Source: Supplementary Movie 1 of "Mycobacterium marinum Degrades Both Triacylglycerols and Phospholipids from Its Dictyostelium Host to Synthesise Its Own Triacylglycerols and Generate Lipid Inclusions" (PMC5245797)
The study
The authors use the amoeba Dictyostelium discoideum infected with Mycobacterium marinum to study how host lipid stores, and the host enzymes that make triacylglycerol (Dgat1 and Dgat2), matter during mycobacterial infection.

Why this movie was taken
It characterises two host markers; no infection is described for this movie. Live wild-type Dictyostelium cells express Dgat2-GFP (green; a triacylglycerol-synthesising enzyme reported earlier on lipid droplets) and RFP-Plin (red; the Dictyostelium homologue of perilipin, a lipid droplet protein). Upper row: medium without added fatty acids; lower row: medium supplemented with fatty acids. Columns, left to right: Dgat2-GFP, RFP-Plin, merged (overlap appears yellow). Each image is a maximum projection of 6 sections 1.5 µm apart, one every 5 min; the printed clock, apparently hours:minutes, ends at 05:20. The movie opens with a text card. Scale bar: 5 µm according to the card, 10 µm according to the matching figure legend, so uncertain.

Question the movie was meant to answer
Where are the two proteins in the cells over time, and does this differ with and without added fatty acids?

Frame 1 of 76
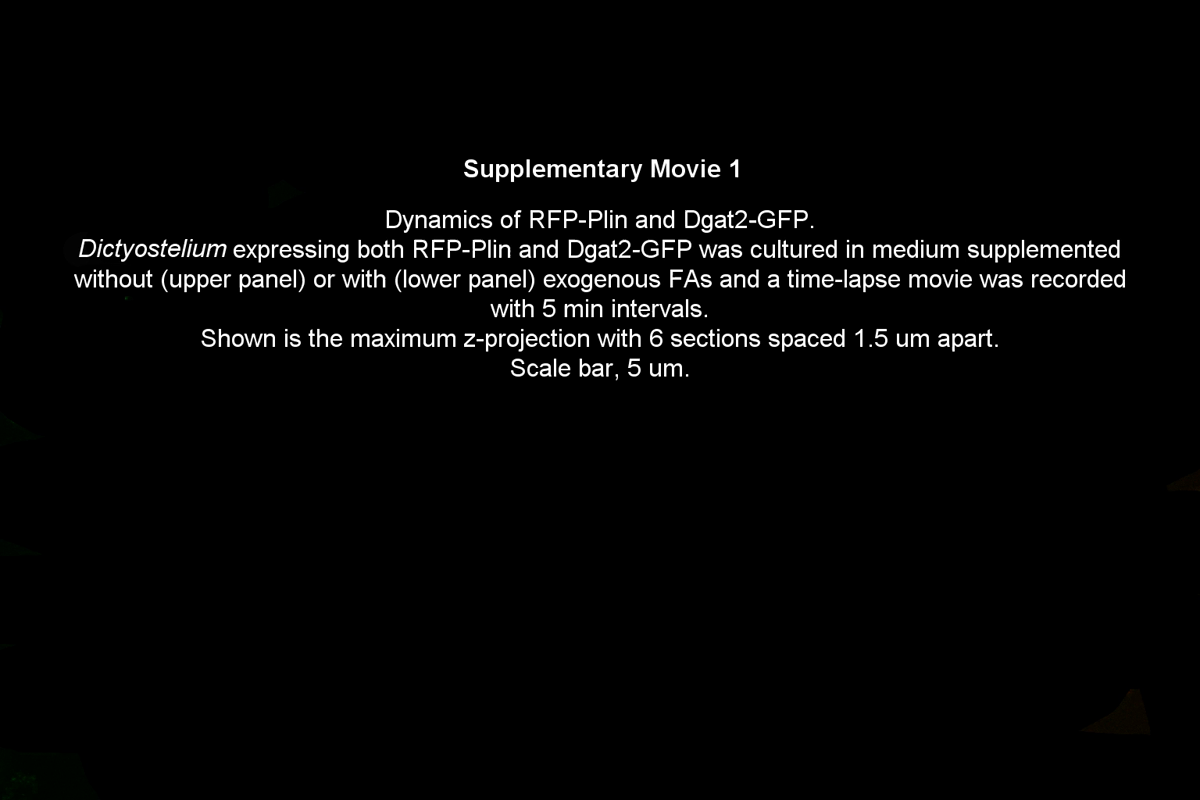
Dictyostelium amoebae store surplus fatty acid as triacylglycerol, and this movie asks where two proteins of that pathway sit. In eukaryotic cells generally, fatty acids are activated to acyl-CoA, and DGAT enzymes join an acyl chain to diacylglycerol. The product collects between the leaflets of the endoplasmic reticulum (ER) membrane and buds into the cytoplasm as a droplet wrapped in a phospholipid monolayer. Perilipins bind that surface, typically from the cytosol, and help shield the lipid from lipases. Dgat2 enzymes in other organisms are anchored in the ER by a membrane hairpin and can move onto growing droplets, so the enzyme can make fat at the droplet itself.

The experiment compares cells without and with added fatty acids. If feeding drives storage, RFP-Plin should probably shift from a diffuse cytosolic pool to rings or spots, and Dgat2-GFP should either join it there or remain in ER-like membranes. Overlap in a maximum projection can also come from structures stacked at different depths, so matching shapes and shared movement will count for more.

The cells' starting state cannot yet be read: the title card fills this frame, and only extremely faint cell outlines show at its edges, too weak to place either protein.

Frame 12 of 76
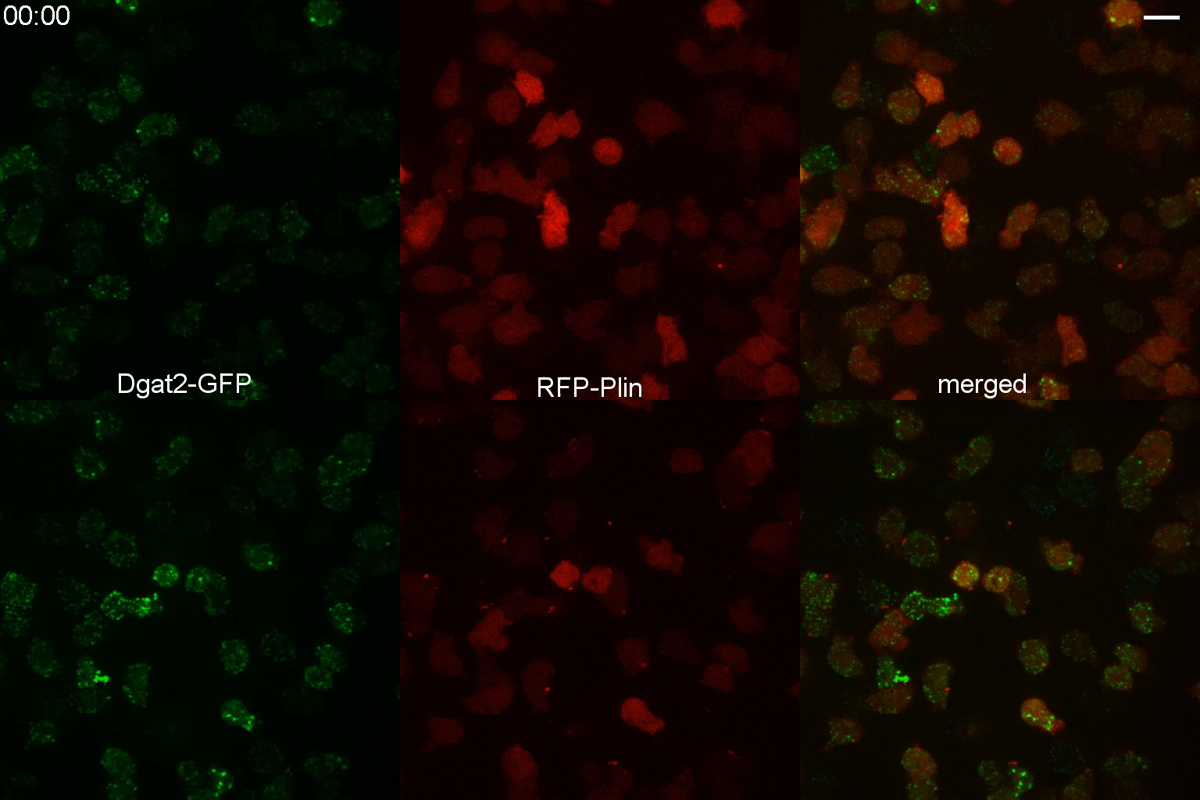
At the first time point (00:00), unfed amoebae hold most RFP-Plin as a diffuse pool filling the cytoplasm, which suggests they have little droplet surface for it to bind. Its level varies widely from cell to cell, probably through uneven expression of the construct.

Dgat2-GFP is already concentrated in many small spots per cell in both conditions, so this punctate pattern does not require added fatty acid. My earlier choice between droplets and a continuous ER-like pattern was too narrow: the spots could be ER subdomains, tiny droplets with little Plin, or clusters of overexpressed enzyme.

With fatty acids, Plin is still largely diffuse, but several cells carry small Plin spots, often near their edges, which are rare in unfed cells. These may be early droplets, although some could be particles on or outside cells. Most Dgat2 spots lack a matching Plin spot, and yellow areas mainly reflect Dgat2 spots over diffuse Plin, so the two proteins are not yet clearly sharing a structure.

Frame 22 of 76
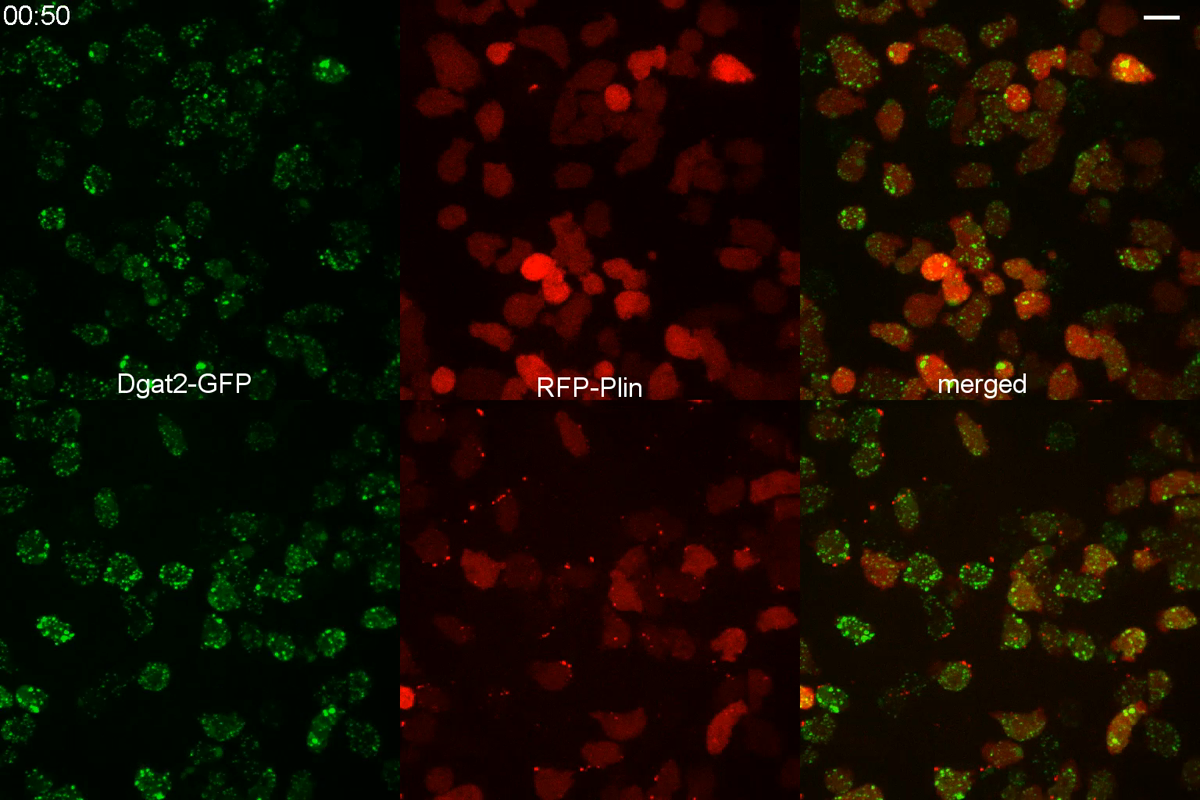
The fed amoebae still show no convincing recruitment of either protein to shared droplets after 50 min. RFP-Plin remains mostly cytosolic in both conditions, so any new lipid surface has not visibly drained that pool.

In the fed culture, compact Plin-channel spots have become more numerous, while unfed cells remain nearly free of them. Many now lie at cell edges, and some form short strings between cells where no cell body is evident. This weakens my early-droplet reading: cytoplasmic droplets should stay inside cells and travel with them. Fatty acid aggregates, perhaps fluorescent themselves, or material shed by cells fit better, although droplets in very weakly expressing cells remain possible.

Dgat2-GFP stays in separate spots, without the Plin-channel spots. These spots stand out more in both conditions than at the start, so feeding is not needed for that change; a focus shift or cell turnover through the field could explain it. The amoebae keep crawling and changing shape, showing that they remain active.

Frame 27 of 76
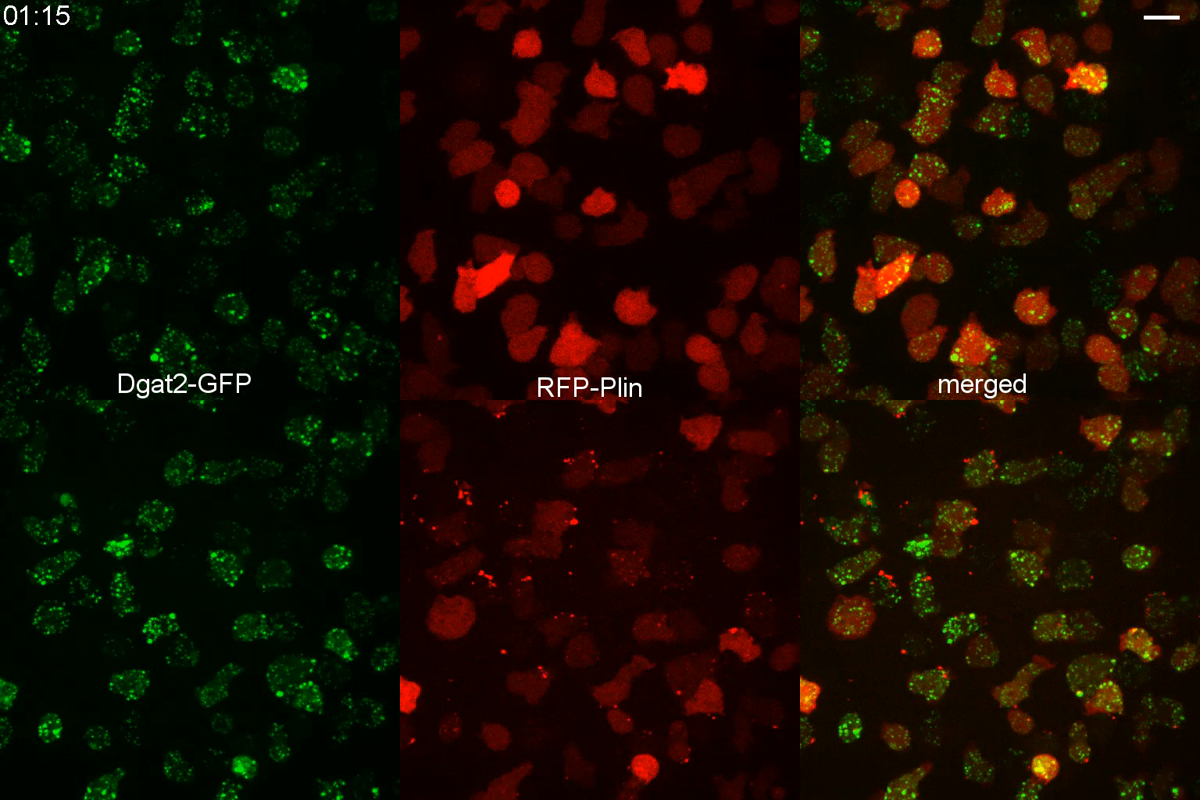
Fed amoebae may be starting to put Plin on internal lipid surfaces, but most of the pool is still cytosolic. By 01:15 a few dim fed cells look finely speckled in RFP-Plin, with small spots that appear to lie within the cell outline rather than only at its edge. Unfed cells keep a smooth Plin signal. These specks could be the first small droplets, or fatty acid particles the cells have engulfed or carry on their surface; they will need to grow and move with their cells to count as storage.

The brighter Plin-channel material in the fed culture has gathered from scattered spots into irregular clumps beside and between cells, and these shift position between time points. Crawling amoebae are probably dragging and bunching sticky extracellular aggregates, which supports the non-droplet reading for this material.

Dgat2-GFP remains punctate in both conditions. Its spots do not consistently match the Plin specks, so shared droplets are still not shown.

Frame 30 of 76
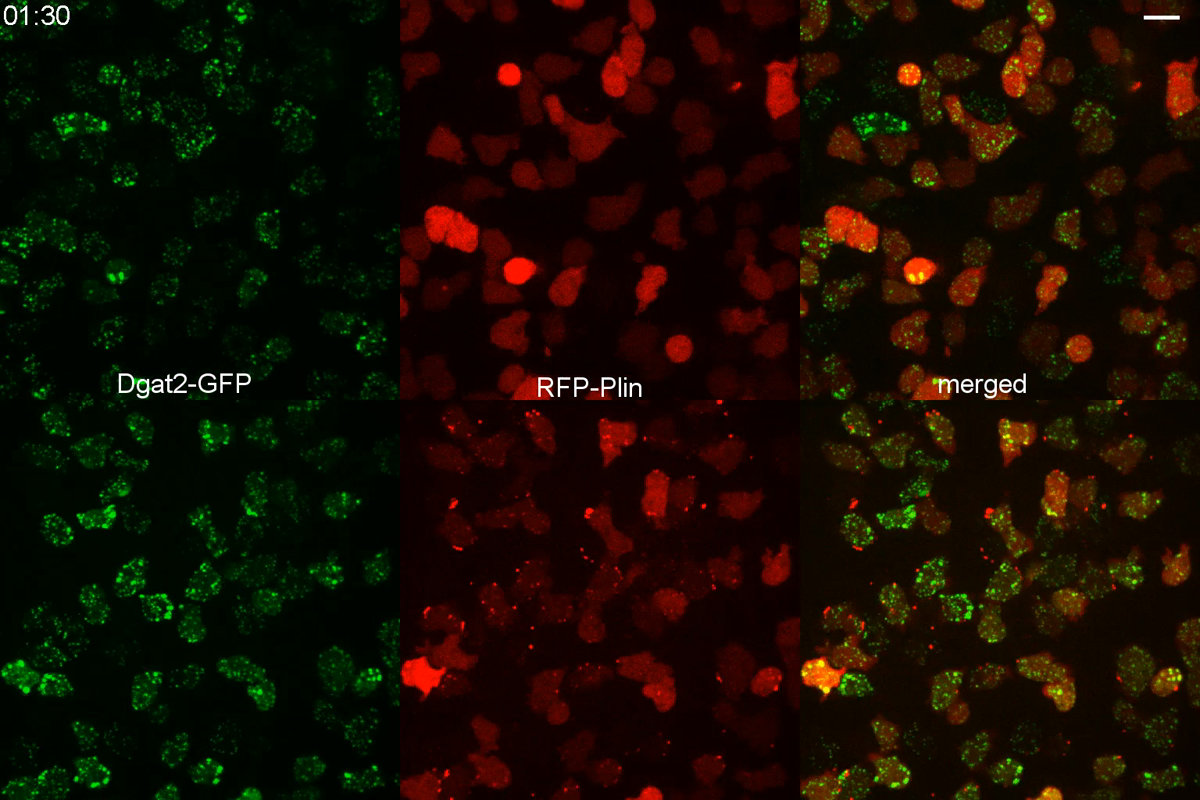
Fed amoebae now more often carry Plin-channel specks within their outlines, so Plin is probably beginning to bind small lipid droplets. At 01:15 only a few dim cells looked speckled. By 01:30 fine spots are scattered through many fed cells, and speckled cells are present at each time point between, so this is more than a single-frame flicker. Unfed cells keep a smooth cytosolic pool throughout. Most Plin in fed cells is also still diffuse, as expected if droplet surface is scarce.

The large irregular clumps outside cells have become less prominent, leaving smaller spots at cell edges. Amoebae may be breaking up or engulfing this material, so some internal specks could be cargo in endosomes rather than droplets. The cells crawl too far in 5 min to trace individual specks.

Dgat2-GFP remains punctate in both cultures, but enzyme and coat have begun to share sites in fed cells. By 01:30 about four in ten fed Plin specks sit on a Dgat2 spot, roughly four times what neighbouring positions give, although only about a quarter of Dgat2 spots carry Plin. Unfed cells show hardly more overlap than chance. Unfed cells with almost no RFP-Plin show no Plin-channel signal at their Dgat2 spots, so bleed-through does not explain the sharing.

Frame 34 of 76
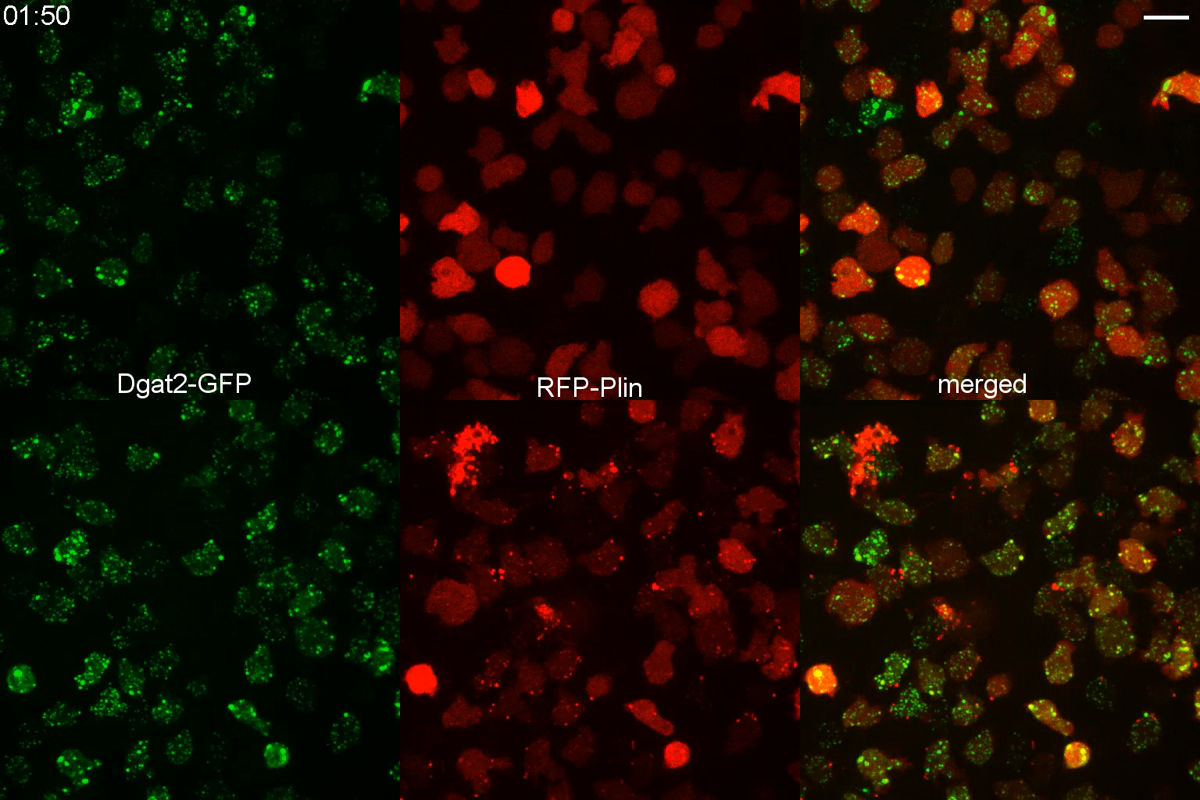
Fed amoebae move slowly further into storage: fine Plin specks persist within many of them, and the share of their Dgat2-GFP spots that carry Plin rises from about a quarter to about a third. No speck has visibly grown into a ring or drained the cytosolic pool. Unfed cells still keep Plin smooth, so the difference between cultures widens.

The main newcomer is a knobbly mass at least as large as an amoeba, bright in the Plin channel, which appears among fed cells between 01:35 and 01:40 and then changes shape without dispersing. That is probably too abrupt for a cell to have built such a store in place, and the mass has no smooth cell outline and few Dgat2 spots of its own. An extracellular lipid aggregate settling or being dragged into view fits best, although a dying cell or a droplet-packed amoeba that crawled in remains possible. Its arrival weakens my suggestion that cells were clearing the clumps.

Dgat2-GFP stays punctate in both cultures. Yellowish spots in bright unfed cells mostly reflect Dgat2 over diffuse Plin. In comparably bright fed cells Plin is about twice as enriched at those spots, so part of that overlap is probably recruitment.

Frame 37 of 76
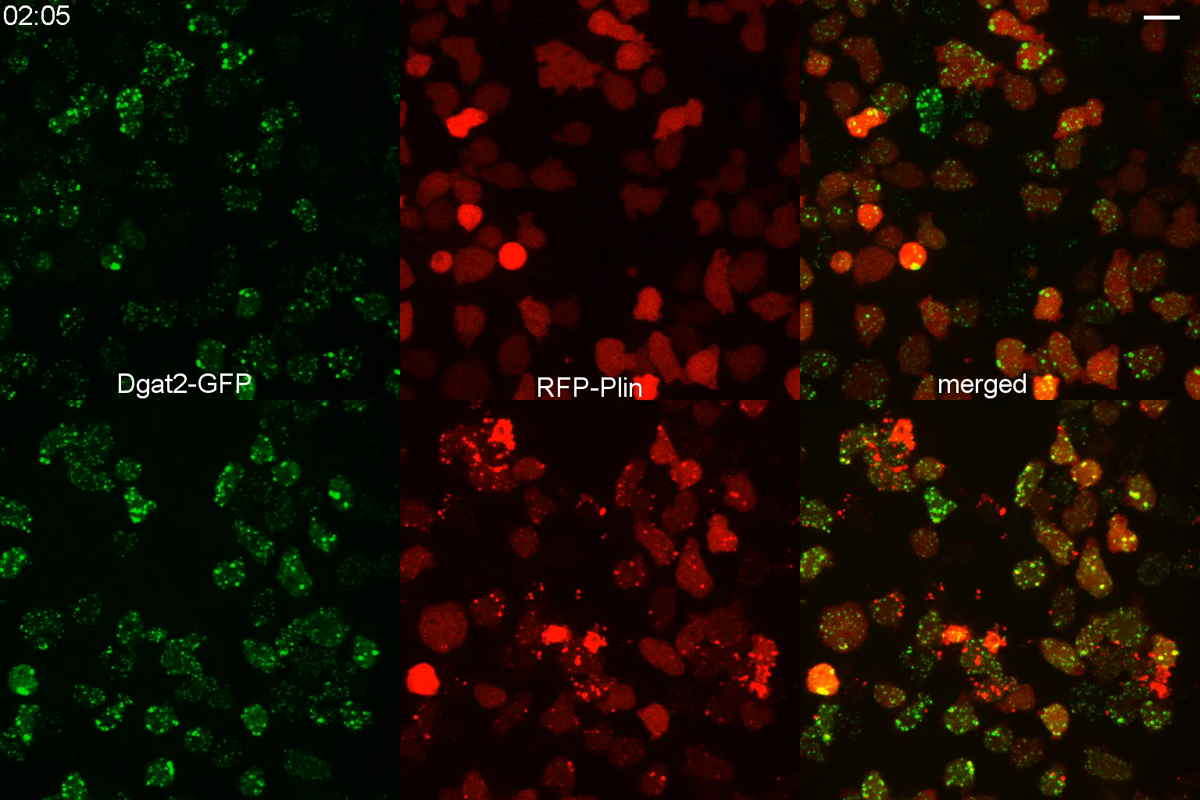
Fed amoebae appear to be working through the lipid-like material around them. The knobbly mass, compact at 01:50, opens out by 02:00 into a smaller bright core and many separate spots. At 02:05 these spots lie across a large Dgat2-positive cell or cell group, so my reading that it changes shape without dispersing no longer holds. Other clumps gather farther down the fed culture, and one passes through a partial ring beside amoebae before breaking into pieces within 10 min. Crawling cells are probably pulling the aggregates apart and perhaps engulfing fragments, but the projection cannot separate spots inside a cell from spots on its surface. A cell shedding or rearranging stored droplets remains possible.

Where these coarse spots overlie Dgat2-positive cells, most Dgat2-GFP spots stay distinct from them, so the enzyme is not visibly recruited to this material. Across the fed culture, by contrast, about four in ten Dgat2 spots now carry Plin, well above the one in ten of neighbouring positions. Storage at enzyme sites is therefore spreading, although most fed cells retain a large cytosolic pool. Unfed cells still keep RFP-Plin smooth.

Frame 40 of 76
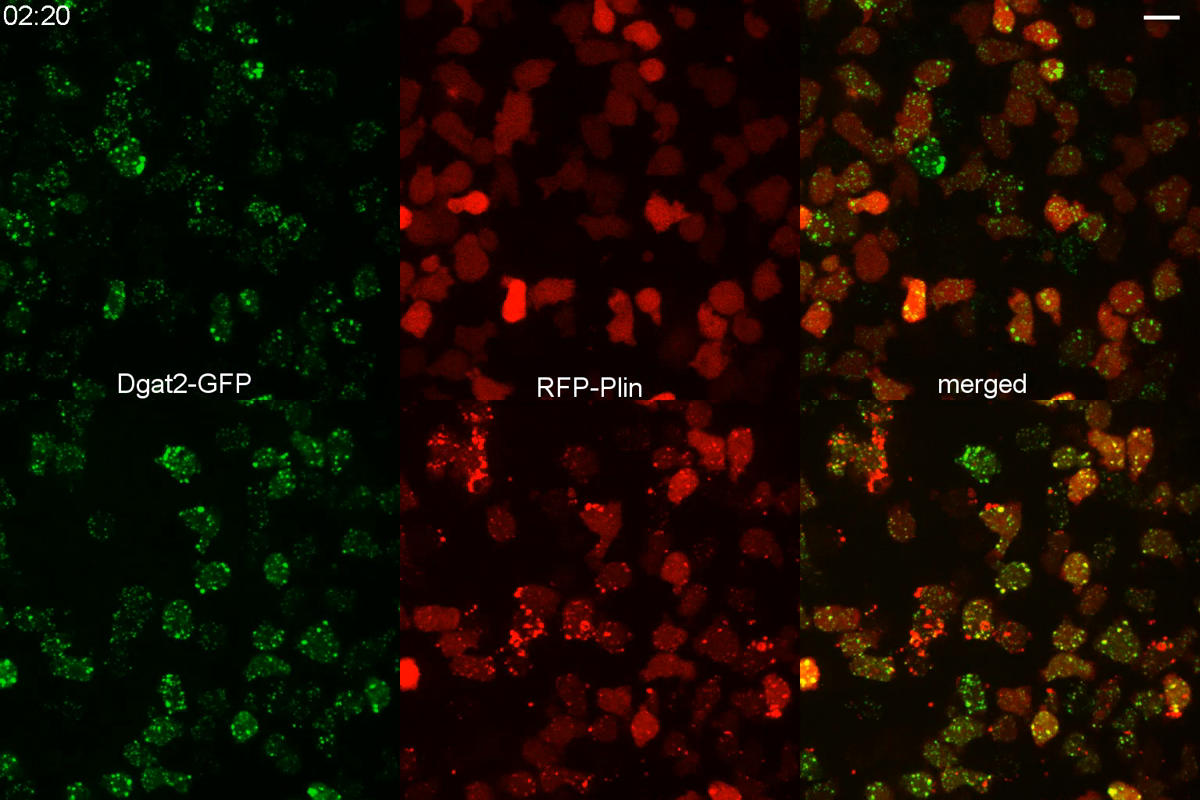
Fed amoebae now seem to hold more distinct Plin-positive structures, as the lipid-like clumps around them come apart. The two largest clumps keep bright cores until 02:10, loosen by 02:15, and by 02:20 are strings and groups of separate spots along or over cells. Cells are probably pulling them apart and perhaps taking up pieces, though drift or focus could contribute.

Several fed cells with a well-filled cytosolic Plin pool now also carry clear spots within their outlines, and a few spots near the middle of the fed culture have dim centres. That is what Plin coating a droplet surface would look like, but a hollow aggregate or a filled endosome is not excluded. Unfed cells stay smooth.

Nearly half of the Dgat2-GFP spots in fed cells now coincide with Plin, several times more than stacking in the projection would give. Recruitment of coat to enzyme-bearing sites is therefore likely, while the remaining spots of each protein stay separate.

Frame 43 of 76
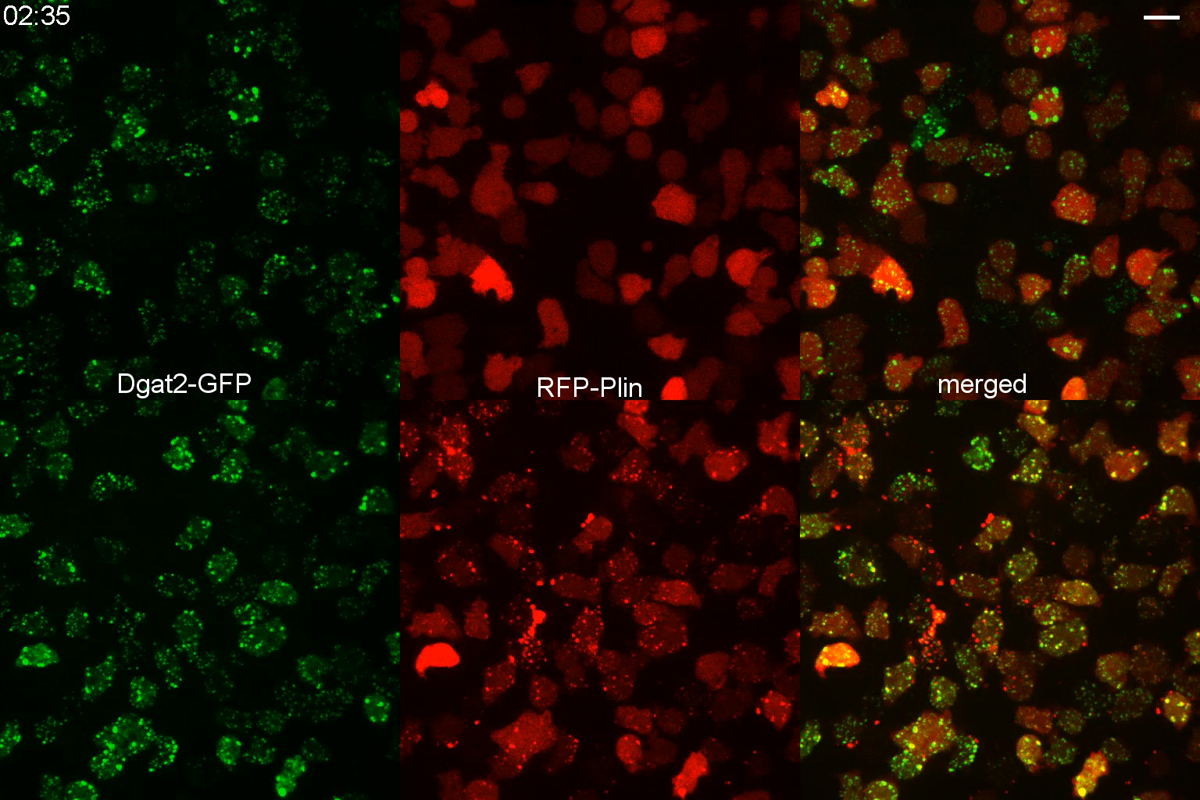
Droplet formation in fed amoebae is probably spreading from a few cells to much of the culture. By 02:35 Plin specks are scattered through the outlines of most fed cells, including several with a substantial cytosolic pool, while unfed cells remain smooth. One dim-centred Plin structure sits in what appears to be the same speckled fed cell at 02:20 and 02:25, then is no longer distinct. Its brief persistence favours a body carried by the cell, either a Plin-coated droplet or an engulfed particle, over random overlap.

The lipid-like clumps do not simply come apart, as my last note implied. The upper one spreads over a cell group, draws into a compact core at 02:30 and scatters again by 02:35, while another core re-forms lower in the culture. Crawling cells are probably bunching and pulling the same material repeatedly, so uptake remains unproven.

Sharing keeps spreading too: just over half of the fed Dgat2-GFP spots now carry Plin, including spots in cells with little diffuse Plin. The others still lack it, so coat reaches enzyme sites unevenly.

